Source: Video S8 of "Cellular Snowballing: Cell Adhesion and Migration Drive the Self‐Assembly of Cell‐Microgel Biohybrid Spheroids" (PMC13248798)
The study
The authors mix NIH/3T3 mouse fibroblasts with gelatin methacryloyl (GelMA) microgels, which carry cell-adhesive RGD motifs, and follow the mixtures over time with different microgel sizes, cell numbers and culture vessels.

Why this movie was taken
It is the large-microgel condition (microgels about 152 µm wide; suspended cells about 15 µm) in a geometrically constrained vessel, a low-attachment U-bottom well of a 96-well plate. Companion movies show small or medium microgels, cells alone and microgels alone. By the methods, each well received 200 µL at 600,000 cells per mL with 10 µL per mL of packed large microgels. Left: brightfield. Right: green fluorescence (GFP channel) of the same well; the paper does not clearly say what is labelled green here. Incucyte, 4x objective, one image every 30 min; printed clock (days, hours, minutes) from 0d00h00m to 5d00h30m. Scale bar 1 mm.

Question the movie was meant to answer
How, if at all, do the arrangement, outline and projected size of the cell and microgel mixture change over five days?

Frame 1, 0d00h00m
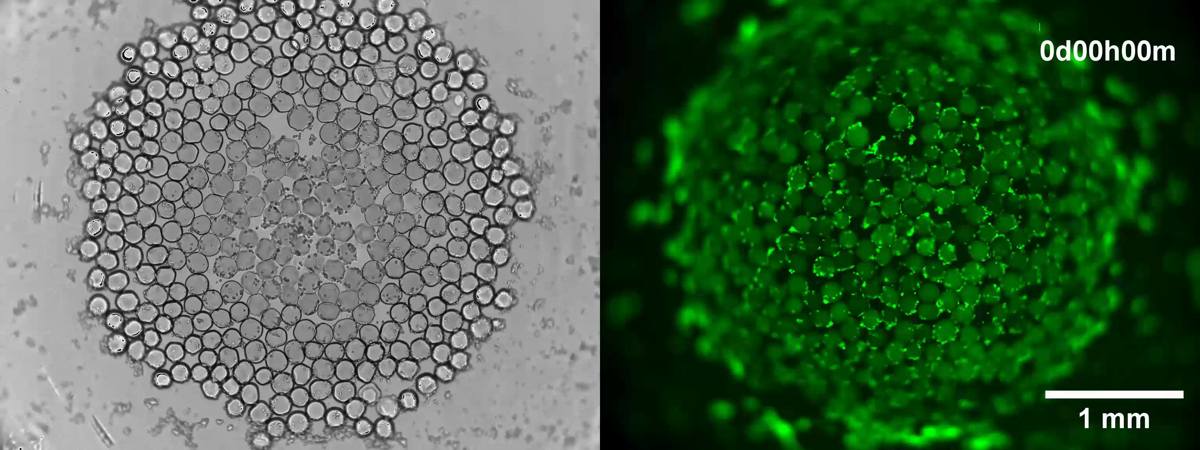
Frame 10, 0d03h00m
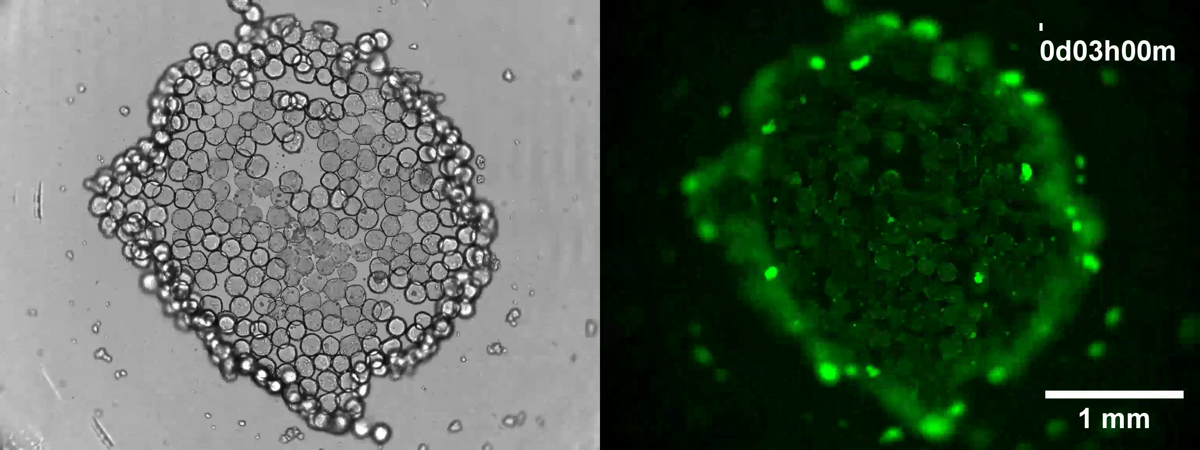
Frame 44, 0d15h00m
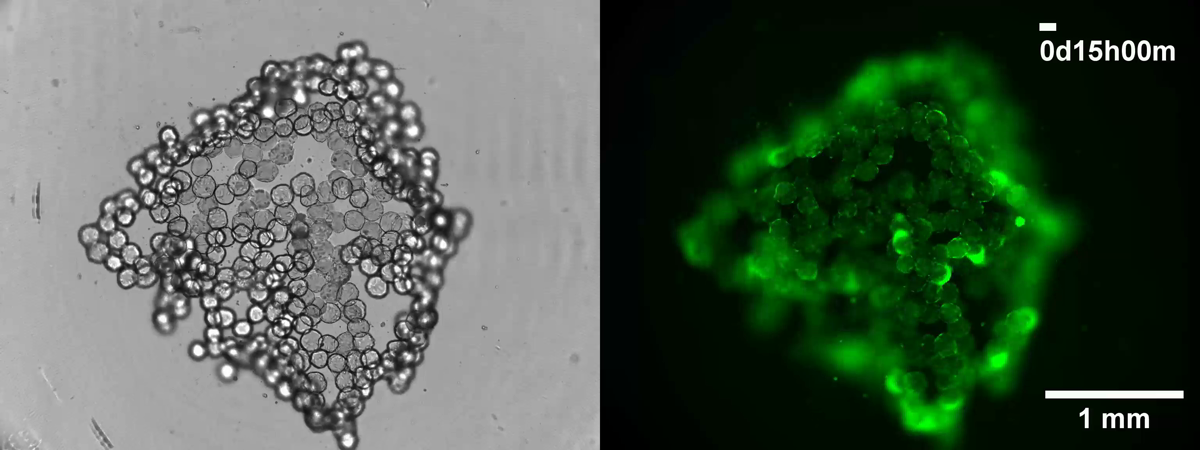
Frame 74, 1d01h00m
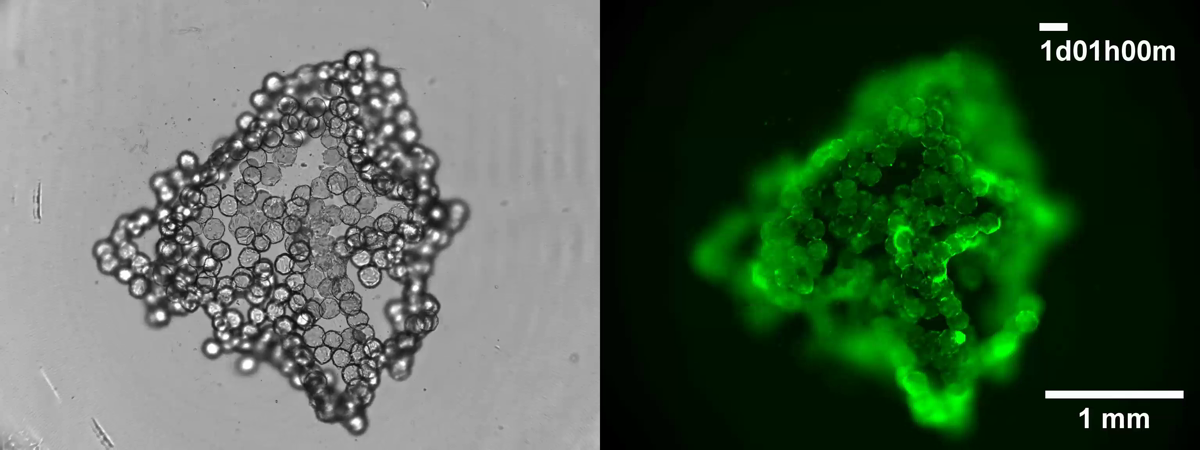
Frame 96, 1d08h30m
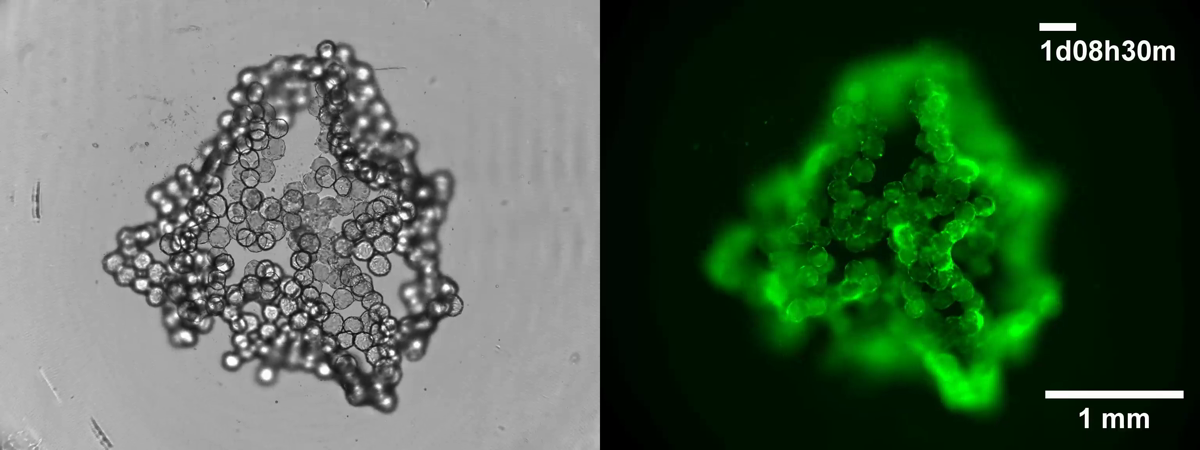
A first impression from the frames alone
A free cell clump travels to the tip of the growing bridge and seems to become its end piece. Seen in the close-ups: a compact bright clump sits alone near the right rim at 0d13h30m. It is nearer the core at 0d15h00m and touches the outermost bead of the forming bridge at 0d17h00m. By 0d20h30m the clump is gone and that bead carries a bright crescent continuous with the bridge. From the scale bar I estimate about 0.3-0.35 mm in 3.5 h, roughly 0.1 mm/h and fairly steady, while the neighbouring beads move much less. A larger clump had already docked further along the same strand between about 10 and 13.5 h. The notes say clumps join the bed, but not that a bridge may be assembled by serial capture of clumps. Fibroblasts usually crawl at tens of micrometres per hour, so this speed suggests towing by a thin tether, sliding down the curved wall, or convection. Identity across the sampled frames is inferred.

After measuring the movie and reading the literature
Cell clumps move inward and coat beads
Clumps of cells outside a bed of gel beads move inward in a bowl-shaped well, in irregular jumps, and stick to and spread over beads already there; one coated bead later ends a cell-covered strand, but clumps also move inward in a well that has no beads or strand.

What drives the clumps was not tested: wall slope, flow and cell force were not measured or perturbed, so gravity is an inference. Nor was it tested whether clumps help build the strand.

Fibroblasts that land on the bare, low-attachment wall of the U-bottom well form compact clumps. The first reader saw one reach a bead that later ends a green, cell-rich strand, and suspected a bridge built by serial capture, perhaps by towing.

The event is real. With repeated frames removed and drift about 1 px, a clump about 82 um wide can be followed from 11 h to 15.5 h to a single bead, where it spreads into a crescent from about 17.5 h. That bead is the outer end of the strand from 20.5 h on. But the clump starts outside the rim and passes beneath it, moves in jerks of 78-508 um/h, and joins a bead already in place. A larger and a smaller clump also come from outside and dock. So 3 of 3 followed clumps dock, yet only 1 of 3 gives the end bead, and the third clump's signal fades.

Inward motion does not need a bridge. Tracks go inward in 30 of 32 cases here, 20 of 20 in the cells-only well and 10 of 10 in the medium-bead well, one well each. Median speed is 170 um/h without beads, 86 um/h here and 50 um/h with medium beads. The net headings of the target and the larger clump are 2.7 and 4.5 degrees from the bed centre.

Some measurements go the other way. About 10% of large steps are not inward. Five of the target's nine steps, including all four from 13 to 15 h, point nearer its final bead than the bed centre. As the bead was picked because the path ends there, this is biased, but a late local pull stays possible. The bed's own contraction was not subtracted, and clumps in the cells-only well may pull on each other.

The source paper says that spheroids formed apart may adhere to bead assemblies on contact in the flat vessel. It shows no clump tracks in the passages and figures opened (Figs 1, 4, S12, S18, S20); Figs 2, 3 and S19 were not opened. Drift and fusion of satellite spheroids in concave wells is published (PMC10419262). What remains is an ordinary case: inward gathering in a curved well, then adhesion to beads.

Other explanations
1. Pull or guidance by the strand, perhaps only near the end (about 10%). For: the target's late steps point nearer the bead than the centre. Against: inward motion occurs with no beads in 20 of 20 S9 tracks; the larger clump's 3 main steps lie 2-7 degrees from the centre and 16-30 from the target's final bead, which was not its own docking bead; no tether seen, but a thin one would not be resolved.
2. Active crawling of the clump (about 5%). Against: low-attachment wall, compact shape, steps of hundreds of um/h. Not excluded by a perturbation.
3. Convection or vibration as main driver (about 10%). For: jumps and rests. Against: inward heading over many hours. Common jump times could not be established.
4. The clump leaves and the crescent comes from cells already on the bead: contradicted for the target (frames 46-51 and on).
5. Bridge built by serial capture: the strong form is unsupported. Beads are already present; 1 of 3 followed clumps gave the end bead, and no strand without clumps was compared.

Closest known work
PMC13248798 (source, opened): spheroids formed apart adhere to bead assemblies on contact, in a flat vessel. Nearest other paper opened, PMC10419262 (passages): satellite spheroids drift to and fuse with a parental spheroid in concave agarose wells, faster in V-bottom than concave than flat wells; tumour cells, no beads. Abstracts only: PMC5003351 (aggregation model with adhesion and gravity) and PMC7787963 (fibroblast aggregation on flat low-attachment wells depends on motility). Left as new: only the followed path of clumps under a bead bed's rim onto beads in a U-bottom well.

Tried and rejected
Low-threshold blob tracking (119 movers of 457 tracks) had bead-edge and link errors; replaced by a round, bright, isolated-blob filter. Synchronous jumps: too few tracks per interval. Steady 0.1 mm/h motion: rejected. Origin inside the rim: rejected. Tether: none seen, not resolvable at 7.3 um per pixel. A test of clump-bearing against clump-free bead rows, and subtraction of bed contraction, were not run.

